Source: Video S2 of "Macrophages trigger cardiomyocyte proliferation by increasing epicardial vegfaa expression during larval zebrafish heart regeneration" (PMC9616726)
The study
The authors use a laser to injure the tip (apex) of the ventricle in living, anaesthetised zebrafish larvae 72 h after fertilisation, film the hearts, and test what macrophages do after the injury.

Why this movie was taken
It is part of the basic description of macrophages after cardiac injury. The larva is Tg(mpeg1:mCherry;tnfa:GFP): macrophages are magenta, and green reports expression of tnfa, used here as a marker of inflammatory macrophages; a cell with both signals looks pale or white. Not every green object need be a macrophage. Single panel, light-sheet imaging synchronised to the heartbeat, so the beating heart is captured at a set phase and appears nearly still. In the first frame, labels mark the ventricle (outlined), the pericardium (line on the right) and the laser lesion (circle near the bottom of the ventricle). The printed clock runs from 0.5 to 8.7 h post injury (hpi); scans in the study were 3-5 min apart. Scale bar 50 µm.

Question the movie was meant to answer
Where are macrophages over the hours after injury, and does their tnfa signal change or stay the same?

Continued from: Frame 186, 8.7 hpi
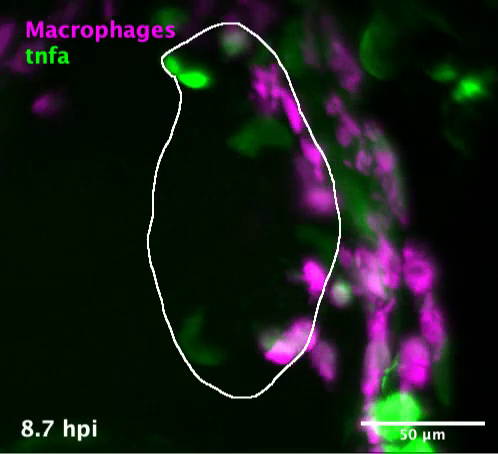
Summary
Damaged tissue attracts macrophages, which migrate along heart surfaces, survey and sometimes stay; some also express the inflammatory cytokine gene tnfa. At 0.5 hpi most macrophages lay along the pericardium, with only one at the lesion border and another at the nearby ventricular edge. Visible recruitment began at about 1.0-1.8 hpi, when macrophages reached the apical ventricle, probably drawn by damage signals. More moved along the wall from 1.9 hpi, but some reversed, so traffic ran both ways. Two tnfa-negative macrophages held position near the lesion from about 2.4 hpi for hours; one appears to be the lesion-border cell present since 0.5 hpi.

The macrophage at the ventricular edge at 0.5 hpi stayed there throughout and is the cell the authors marked at 3.7 hpi as becoming tnfa-positive. Its GFP relative to mCherry rose faintly from about 1.7 hpi, roughly doubled by 3.1 hpi, rose again near 5.5 hpi and reached parity by about 7.1 hpi, persisting to 8.7 hpi. A tnfa-positive macrophage already present outside the ventricle probably moved up beside it by 3.6 hpi, then left for the lesion cluster at 7.6-8.0 hpi. Other macrophages kept joining and leaving until the end.

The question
The movie answers partly. Macrophages begin mainly pericardial (0.5 hpi), gather along the ventricular wall and near the lesion (2.2 hpi), and remain in both the pericardium and injured ventricle at 8.7 hpi. In other larval hearts most macrophages recruited by 2 hpi also came from the pericardial region (PMC7604347). Their tnfa states differ: some are positive early and appear to stay so, at least one switches in place from negative to positive (0.5 to 3.1 hpi, strengthening to about 7.1 hpi), and most stay without clear GFP. A rounded pericardial cell above bright GFP-only tissue may also gain weak GFP after about 5.2 hpi, but scattered light could contribute. The 3 h onset matches tail wounds (PMC4521581). I saw no convincing loss of tnfa expression, but stable GFP could hide transcriptional shutdown. Crowding, changes in depth and a single larva without an uninjured control limit cell tracking, counting and attribution to injury.

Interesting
1. Nearness to the lesion did not predict tnfa expression. Two macrophages stood near the wound at 0.5 hpi; the one at the lesion border stayed tnfa-negative for hours while the one at the ventricular edge switched. Neither travelled far, so recruitment is not needed for the switch; origin, surface niche or local cues may set competence. Confidence is fairly high until about 7 hpi, after which identities near the lesion blur. Photoconverting pericardial and ventricular macrophages before injury, then tnfa imaging, would test this.

2. The marked cell was already switching before the established tnfa-positive macrophage reached it, so that neighbour did not start the switch. The later rises in GFP occurred while the two touched and could reflect signalling between them or simply continued accumulation. Confidence in the order of events is high; in signalling, low. Ablating one partner, or imaging many pairs with an NF-κB reporter, would test it.

3. Macrophages repeatedly reversed along the wall (2.6, 3.0, 6.9 and 8.7 hpi), suggesting surveying combined with weak directional bias. Confidence in two-way traffic is high, in its cause low. Tracking in three dimensions in injured and uninjured larvae, with damage signals blocked, would separate these.

